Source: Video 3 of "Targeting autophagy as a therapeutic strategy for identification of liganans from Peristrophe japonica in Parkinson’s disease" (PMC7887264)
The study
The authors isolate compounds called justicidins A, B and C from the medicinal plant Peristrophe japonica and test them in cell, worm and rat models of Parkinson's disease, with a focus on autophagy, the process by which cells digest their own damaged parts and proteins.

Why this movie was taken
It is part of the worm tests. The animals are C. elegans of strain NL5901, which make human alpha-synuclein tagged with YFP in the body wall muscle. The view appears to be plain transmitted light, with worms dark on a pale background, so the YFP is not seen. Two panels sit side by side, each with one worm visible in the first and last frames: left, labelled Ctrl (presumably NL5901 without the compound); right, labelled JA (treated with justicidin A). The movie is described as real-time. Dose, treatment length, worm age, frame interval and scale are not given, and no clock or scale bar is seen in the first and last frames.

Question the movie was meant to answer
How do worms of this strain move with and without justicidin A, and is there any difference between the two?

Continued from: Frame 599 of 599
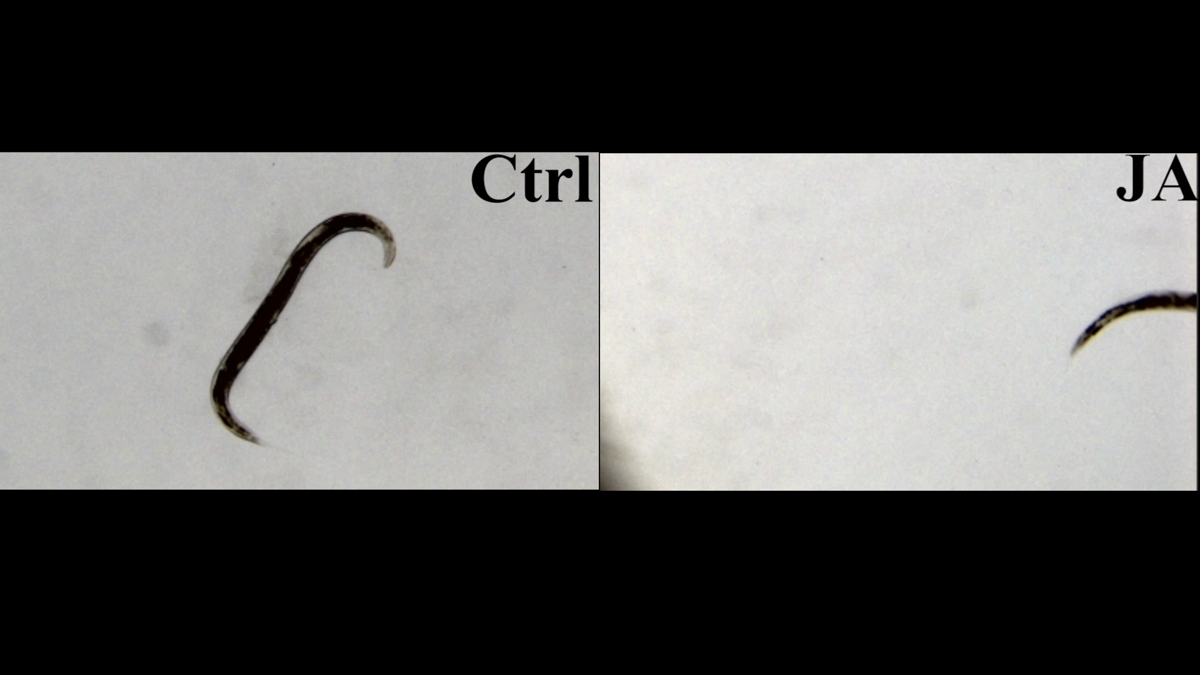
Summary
C. elegans swims by alternately shortening its dorsal and ventral body wall muscles. Head motor circuits usually start each forward bend, and motor neurons plus stretch feedback relay it tailward.

The JA worm ran this cycle throughout, about 20 strokes averaging 29 frames and ranging from about 20 to 46. Its bends always travelled away from the pale, probable head. The longer strokes came from holding a deep bend on one side, as in the near loops around frames 151 to 175 and 199 to 216. Its tail moved about 1.4 body lengths from frame 151, when it had just come into view, to frame 599, by which time the head had left the field.

The control worm moved slowly and in phases. It first moved mainly its head. From about frame 115 to 183 bends ran from tail to head, a slow backward run. It then turned to forward waves, coiled almost into a ring around frames 235 to 246, and uncurled. After that its head made cycles of about 40 to 60 frames at first, slowing to 100 to 125. Bends toward its midbody bump could reach the tail, as in the single C near frame 513, but the opposite bends flattened before it. It ended within a tenth of a body length of where it began.

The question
The movie answers partly. It clearly shows that these two worms move differently: the JA worm bends about three times as often, passes bends through its whole body and progresses head-first (frames 151, 255, 413 and 599), while the control bends slowly, changes direction and stays in place. Frames 285 to 531 best show the rate difference. This is consistent with better movement after justicidin A, but one worm per panel cannot establish a drug effect. Age, handling, liquid depth, surface contact and arousal could contribute. Both panels repeat images about equally, which blurs single events by a few frames but not the average rates. Neither alpha-synuclein nor autophagy is visible, so the movie cannot show why they differ.

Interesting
1. The control's tail bent away from the bump side only during the backward run (frames 146 to 210); in forward movement those bends faded first (frames 361 and 599). The rear muscle can therefore shorten on both sides, which points to weak forward relay rather than dead muscle; drag is an alternative. Forward and backward movement are known to use different motor neuron oscillators (PMC5780044). Confidence is moderate for the pattern, low for its cause. Calcium imaging of A- and B-type motor neurons and muscle, plus optogenetic muscle stimulation, could separate these.

2. The control head builds a bend and holds it for up to about 70 frames, then crosses sides in about ten. Normal worms also straighten faster than they bend, explained by a switch at a stretch threshold (PMC8560089), so the unusual part is the long hold. Delayed switching fits better than slow muscle. Confidence is moderate to low. Head motor neuron imaging and tests of dopamine and serotonin, which are known to influence crawling and swimming gaits, would help.

3. Both worms bend deepest and longest on the side of the midbody bump, and the control's backward run followed by a near-ring resembles a reversal and ventral turn (PMC3614513). If the bump is the vulva, this is a ventral bias. Confidence is low. Tracking many treated and untreated NL5901 and non-synuclein worms, with the vulva identified, would test it.

